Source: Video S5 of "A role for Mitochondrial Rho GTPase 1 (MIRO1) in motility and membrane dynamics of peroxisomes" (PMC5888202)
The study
The authors express a version of MIRO1 (a GTPase known to link mitochondria to microtubule motors) targeted only to peroxisomes in mammalian cells, and test what it does to peroxisome position, movement, number and shape, in healthy cells and in cells from patients with peroxisomal disease.

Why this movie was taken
It is the control for the patient-cell experiment. It shows a living human skin fibroblast deficient in PEX5, part of the machinery that imports proteins into the peroxisome matrix. No MIRO1 construct was added. Because matrix import is defective, peroxisomes are labelled on their membrane with EGFP-ACBD5 TMD-T (green). Single panel, spinning-disk microscope, 37 °C. For fibroblasts, stacks of 9 planes (0.5 µm, 100 ms exposure per plane) were taken in a continuous stream; the exact frame interval and the type of projection are not stated. 125 frames, played at 10× real speed; no clock. Scale bar 20 µm.

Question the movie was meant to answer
What do the peroxisomes in PEX5-deficient cells look like, and how, if at all, do they move or change shape over time, without added MIRO1?

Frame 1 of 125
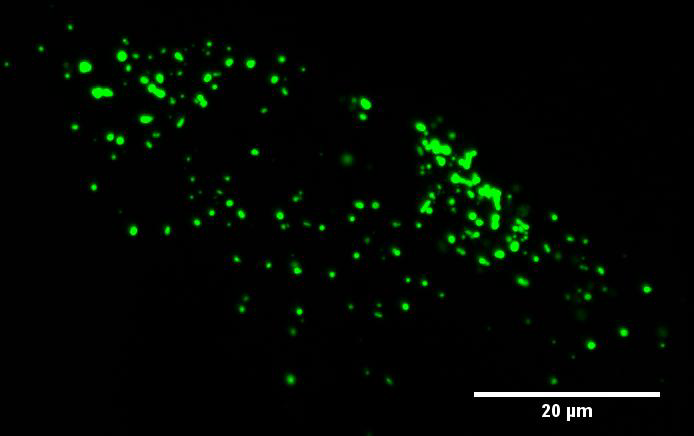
This patient fibroblast still builds peroxisomal membranes but cannot fill them normally. PEX5 is the cytosolic receptor that carries most matrix enzymes to the peroxisome; membrane proteins instead insert through PEX19 and PEX3, a route that does not need PEX5. EGFP-ACBD5 TMD-T, a tail-anchored membrane fragment, therefore marks the organelles even when their matrix is largely empty. In other mammalian cells, most peroxisomes jiggle or stay tethered, often to the ER, while a minority run along microtubules on kinesin or dynein. They multiply by elongating through PEX11β, constricting and dividing with DRP1. With no MIRO1 construct added, the movie tests how much movement and remodelling the cell's own machinery provides.

At the start, the membranes are mostly separate, rounded bodies spread through the cytoplasm, with no long tubules standing out. They vary from tiny puncta to bodies about 1 µm across, though bright signal probably exaggerates the largest. Enlarged, fewer peroxisomes are typical of import-deficient cells, but there is no healthy cell here for comparison. Many crowd into a band nearly 20 µm long, perhaps near the nucleus, which is unlabelled. The short rods and branched shapes there could be elongated peroxisomes or touching neighbours that are not resolved. One frame cannot reveal motility.

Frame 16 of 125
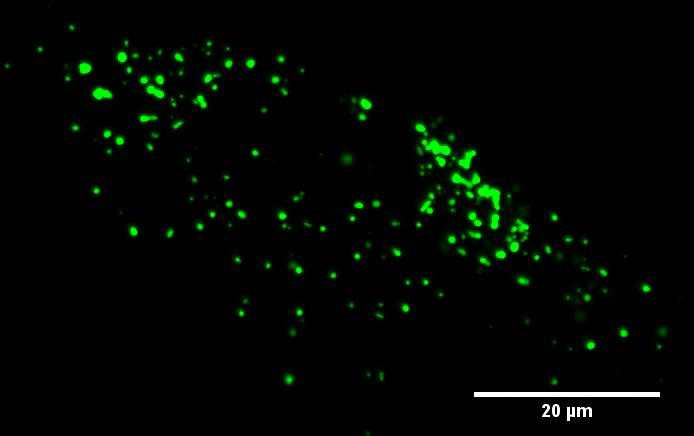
Most peroxisomes are held nearly in place, jiggling or drifting by about half a micrometre or less. The crowded band keeps its arrangement, which suggests tethering or confinement in packed cytoplasm. A few small ones travel: one faint punctum in the sparse central region glides steadily for roughly 2 µm toward a neighbour until the two can no longer be resolved. Its directed path suggests a motor on a microtubule, so the cell retains some transport without added MIRO1; contact or overlap explains the meeting without requiring fusion.

The clearest remodelling is in the peripheral group away from the band, where one peroxisome turns from a compact oval into a body with a thin tail, nearly 2 µm long in all. The tail emerges early and then persists. A motor pulling on membrane, or PEX11β-dependent elongation, could produce it, though a small neighbour emerging alongside is possible. No separation has followed, so this is not yet division.

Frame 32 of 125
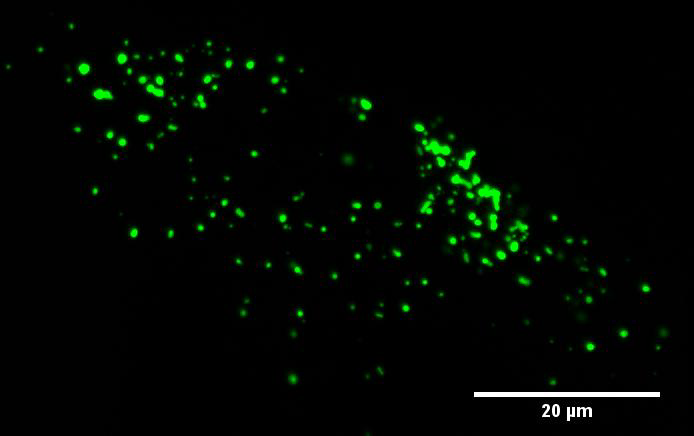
The travelling punctum that met a neighbour earlier now seems to set off again, so the cell's own motors make a long run with a pause in it. The merged spot in the sparse region separates into two puncta: one stays put, while the other travels about 5 µm along a nearly straight path toward the peripheral group, on much the same heading as the earlier glide, until it can no longer be told apart from a peroxisome there. Its brightness matches the punctum that glided in, so a pause at contact followed by renewed travel is the simplest reading, although the neighbour could have left in its place, or the two could have fused and divided. Sustained direction points to a motor on a microtubule, with dynein or kinesin undetermined because polarity is unmarked.

The tailed peroxisome in the peripheral group draws back into a compact oval early in the interval and stays that way, so its tail did not persist and led to no visible division. A brief pull that then relaxed would explain this better than stable PEX11β-driven growth. Nearby, a short rod pivots and shifts slightly, while the band remains essentially fixed.

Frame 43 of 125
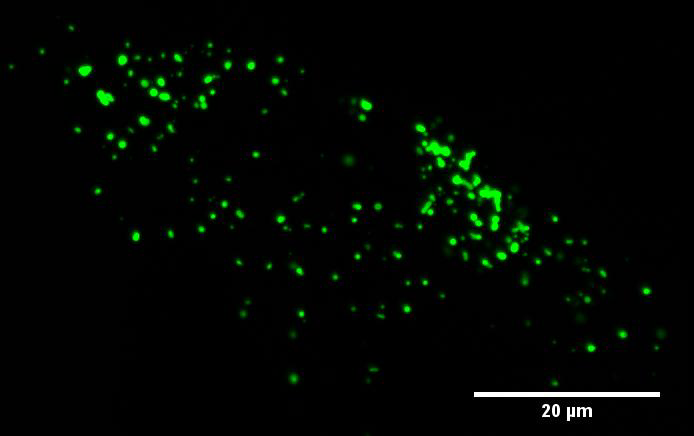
The small travelling peroxisome, or one it has changed places with, carries on beyond the organelle it reached in the peripheral group. A punctum of the same brightness, about half that of the resident, emerges on the far side at once and moves a further 2.3 µm on nearly the same heading, ending in open cytoplasm; the resident keeps its place. If this is one organelle, it has covered more than 11 µm since the first frame in three bursts, each interrupted where it met another peroxisome. That fits a motor working along one microtubule or bundle, slowed or held at contacts.

In the peripheral group, a bright two-lobed body stays joined until the very end, when the signal between its lobes dips to about half their brightness, their centres about 1.3 µm apart. DRP1-driven scission would give this, but so would two touching peroxisomes easing apart, so division is unproven. A larger lobed body nearby swings from lying lengthwise to oblique and becomes more irregular, probably because adhering peroxisomes pivot around one another. A rod at the sparse edge of the cell turns and shifts slightly. The band keeps its layout.

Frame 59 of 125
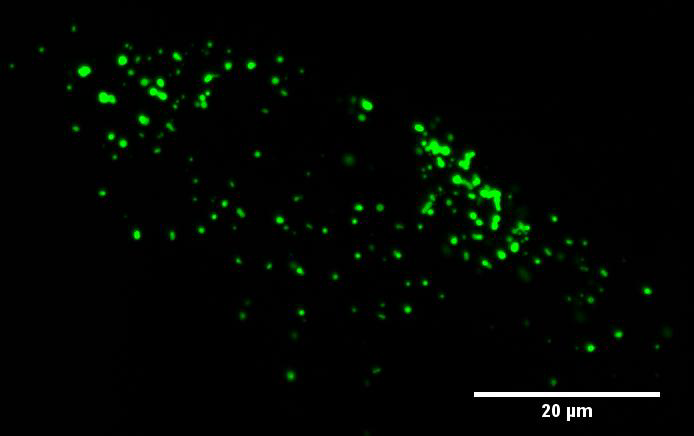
A small peroxisome leaves a larger partner in the sparse cytoplasm between the peripheral group and the band. The two have looked like a pear with a narrow tip, the tip joined by visible signal; here the tip comes off early in the interval, travels about 2.3 µm within several frames, slows, and stays separate. A motor probably pulled it away. This is the best candidate so far for DRP1-driven division at a constricted neck, but release of a touching neighbour would look the same, because the label cannot show whether one membrane joined them.

In the peripheral group, the two-lobed body that had begun to part closes up again at once, which favours transient contact over division there. The larger lobed body beside it turns from an oblique, irregular clump into a flatter, two-lobed one, as expected if peroxisomes pivot around each other, although a single deforming organelle cannot be excluded. The punctum that had run into this group does not go on: it drifts back by a little over 1 µm and lingers, so its motor has probably let go or it has been caught by a tether.

Elsewhere peroxisomes drift by roughly half a micrometre, and the band retains its layout.

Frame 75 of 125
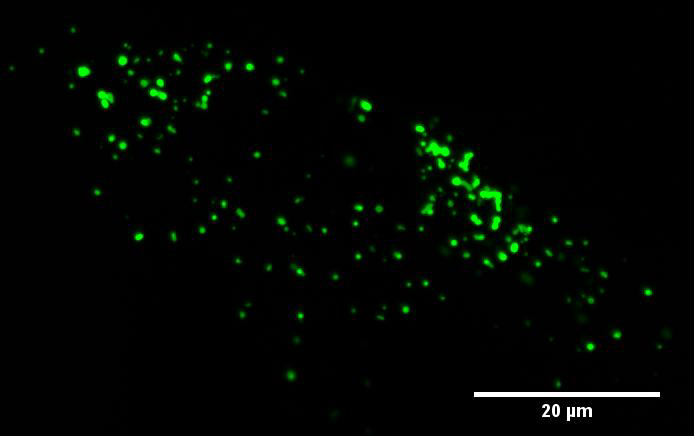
The cell's own motors drive another long run. In the sparse cytoplasm well away from the band, a small rod-like peroxisome lingers and turns, then sets off late in the interval: it passes over a dim neighbour, which stays behind, and within about five frames comes to rest roughly 6 µm away, farther from the band. It can be followed throughout, so this is one organelle carried along, probably on a microtubule. It dims sharply as it leaves, most likely because it moves out of focus rather than losing membrane label. Polarity remains unmarked, so kinesin and dynein cannot be distinguished.

In the peripheral group, the large two-lobed body gradually opens into three lobes that stay in contact. This strengthens the view that it is a cluster of peroxisomes pivoting around one another, though a single organelle budding a lobe is still possible. An isolated bright peroxisome rotates nearly in place, and another shifts about half a micrometre early, then stops.

The band keeps its layout; two neighbours there become unresolved, which probably means contact. No division is visible.

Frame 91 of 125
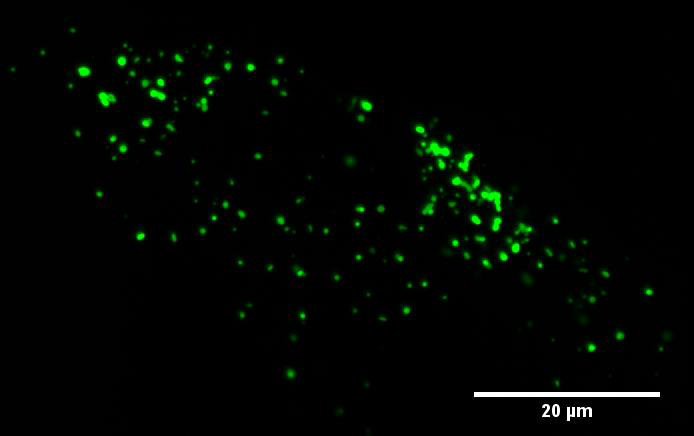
The cell mostly holds its peroxisomes near their positions, with one short directed run. In the sparse cytoplasm, a small punctum that had sat beside a short rod leaves it and moves about 2 µm over several frames, then stops and stays put; the rod barely moves. A brief motor pull that ended after a few steps explains this best, and it shows again that the small member of a close pair is the one that travels.

In the peripheral group, a small peroxisome at the end of a short chain eases away from its larger neighbour. The two are almost touching at first, then a dark gap opens by mid-interval, leaving their centres about 1.2 µm apart. Release from a loose contact explains this best, given that another pair here parted and met again; scission by DRP1 is less likely, since the two were already distinct.

The three-lobed cluster there draws closer again, two lobes blending into one elongated outline while a dimmer third stays attached. Its repeated opening and closing fits adhering peroxisomes shifting around one another better than one organelle dividing. The band keeps its layout, and no tubule grows.

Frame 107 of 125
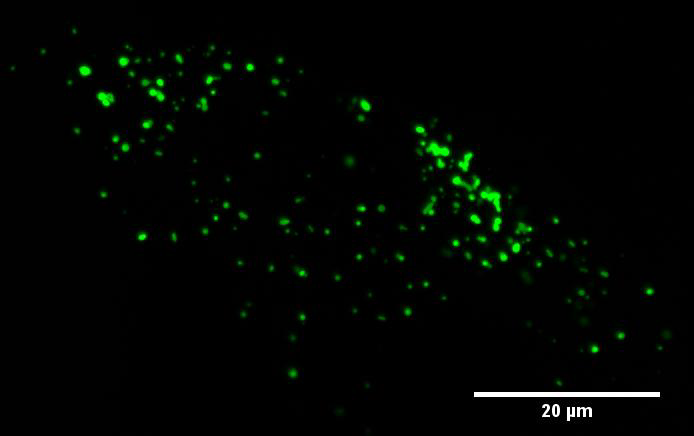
The cell holds most of its peroxisomes in place again, and no multi-micrometre run is visible. In the peripheral group, the cluster that had drawn together reopens early into a compact trefoil: its three lobes become distinct yet never separate. This further supports adhering peroxisomes rearranging around a shared contact, although one lobed organelle remains possible. A nearby two-lobed body pivots slightly and also stays joined.

In the sparse cytoplasm, one peroxisome that was a short oval turns and looks like a short rod, a little over 1 µm long, by the end. It may be stretching under a motor's pull or turning its long side into view; because the change comes so late, I would not call it lasting PEX11β-driven elongation. Beyond the band, a bright peroxisome makes one quick step of about 1.3 µm past a dimmer neighbour and then stays where it lands, as a brief motor pull would produce.

The band keeps its layout, and no division is visible, so the cell's own machinery still produces mostly confined movement with occasional brief displacements.

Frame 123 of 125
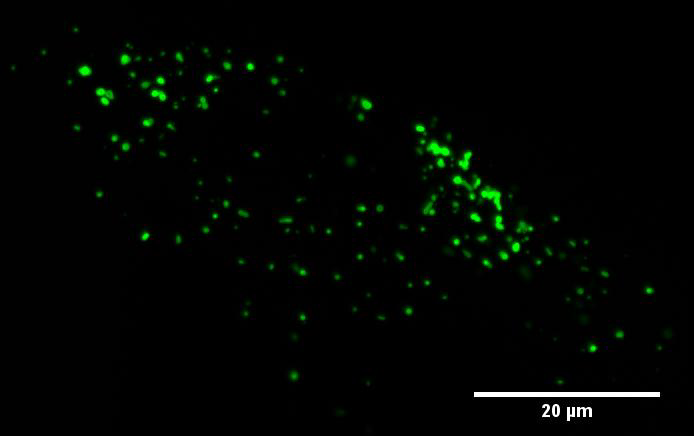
The cell's peroxisomes stay mostly confined as the movie nears its end, but two shape changes become clearer. In the peripheral group, the trefoil loosens: its two brighter lobes move to about 1 µm apart and the signal between them falls to roughly half, while the dimmer third lobe stays bridged. Bleaching lowers display clipping and makes such gaps easier to see, yet the lobes also move, so the loosening is real. It favours a cluster of adhering peroxisomes, although late separation of one lobed organelle cannot be ruled out.

In the sparse cytoplasm, the short rod seen last time persists and becomes slimmer and slightly longer, about 1.2 µm, so it was not just a momentary change. A motor stretching the membrane or early PEX11β-driven elongation would fit, as would a rod turning its long side into view; no constriction or division follows.

Elsewhere in the peripheral group, a peroxisome slides about 1 µm and then comes partly back, and in the sparse cytoplasm a dim punctum steps roughly 0.7 µm and stops while another drifts about half a micrometre the opposite way, suggesting brief individual pulls. The band keeps its overall layout, and no long run is visible.

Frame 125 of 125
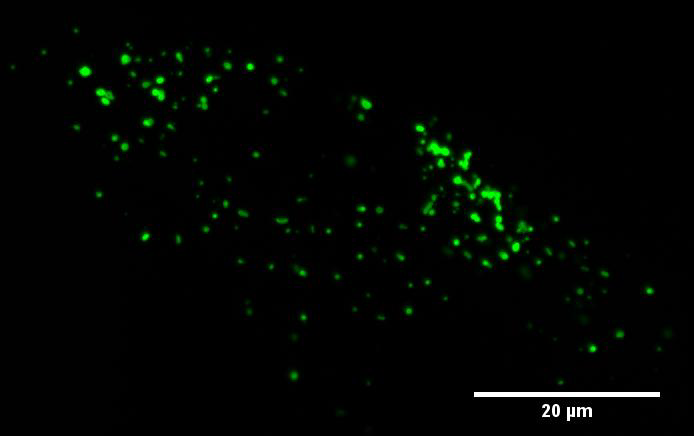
The elongated peroxisome in the sparse cytoplasm is now being moved as a unit. It slides about half a micrometre along its long axis, away from the band, while a dim neighbour stays put, and its outline becomes gently bowed. One explanation is a motor pulling on flexible membrane, or a rod following a curved microtubule. Movement along its length makes a truly elongated organelle more likely than a rounded one, though two small peroxisomes travelling together remain possible. It shows no constriction or division.

Almost everything else holds still, including the band. The trefoil's lobes remain close or touching, with no clear further separation.

Over the whole movie, this PEX5-deficient cell keeps mostly rounded peroxisomes confined near their positions. Its own machinery provides rare long runs, small steps and occasional modest elongation, but no persistent long tubules and no division I can establish. This single control cell cannot show whether PEX5 loss causes that behaviour.

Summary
This fibroblast lacks normal PEX5-dependent matrix import, but it keeps membrane-bounded peroxisomes because membrane proteins insert by another route. The ACBD5 tail marks nearly two hundred bodies, mostly rounded, from small puncta to bodies about 1 µm across. Most stay near their positions throughout, typically shifting by about 0.1 µm over ten frames, probably through tethering or crowding, and the dense band keeps its layout from frame 1 to 125. Directed transport is rare. One small peroxisome probably covers more than 11 µm in three bursts with pauses at other peroxisomes (frames 1–12, 20–30, 33–43); another runs about 6 µm in five frames (70–75); two more leave a close partner and move about 2 µm (46–59 and 76–83). These paths suggest endogenous motors on microtubules, though neither was labelled. Shape changes are modest. One tail extends by frame 16 and retracts by frame 22; a rod appears at about frame 107, lengthens to a little over 1 µm, then slides and bows by frame 125. Lobed groups open and close between frames 43 and 123, best read as contact rather than division. The frame interval is not given; acquisition settings suggest roughly one second per stack, so perhaps two minutes in total.

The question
The movie answers this partly. Without added MIRO1, peroxisomes in this PEX5-deficient cell are mostly rounded and vary in size (frame 1), and they mostly jiggle, pivot or drift by half a micrometre or so. A few small ones run 2 µm or more, often in bursts (frames 1–43, 46–59, 70–83). Shape is largely stable, with one reversible tail (frames 3–22), one late rod (frames 107–125) and rearranging groups (frames 43–123). I see no persistent long tubules. The small lobe that leaves a pear-shaped body at frame 47 and stays apart is the best candidate for division, but it is not proven. This cell alone cannot show the effect of PEX5 loss or of MIRO1. In the study's companion movies, the healthy control fibroblast has many more and smaller puncta, and the PEX5-deficient cell given peroxisomal MIRO1 shows long thin tubules and a larger share of long movements; each is a single cell, so this is only suggestive. Fewer, larger peroxisomal membranes also fit other PEX5-deficient patient fibroblasts (PMC5958128). Slow growth or division could be missed.

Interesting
Peroxisomes in the peripheral group part, meet again and pivot without dispersing (frames 43–59; trefoil, frames 75–123). This could mean that they adhere or share a tether, for instance at the ER, where ACBD5 and VAPB link the two and ACBD5 loss makes peroxisomes move more (PMC5294785). I am moderately confident of contact, less of its cause. Super-resolution or electron microscopy with an ER marker, and depletion of ACBD5 or VAPB, would test it.

The longer runs involved small peroxisomes, several of which started or paused beside another one, while the largest bodies only shifted or turned. Enlarged peroxisomes may be harder to move or more strongly tethered, and contacts may act as stopping points. Confidence is low, with so few runs. Tracking speed and pauses against size in many patient and rescued cells, with microtubules labelled and then depolymerised, would test it.

One peroxisome extended and retracted a tail, another rod persisted and slid lengthwise, and a narrow tip came off a third and travelled away. Pulling may elongate membranes briefly and help a constricted part to leave, with another step needed to stabilise tubules. The shape changes are fairly clear; the mechanism is a guess. Faster imaging with microtubules and DRP1 labelled, plus motor inhibition or PEX11β depletion, could separate pulling, growth and scission.

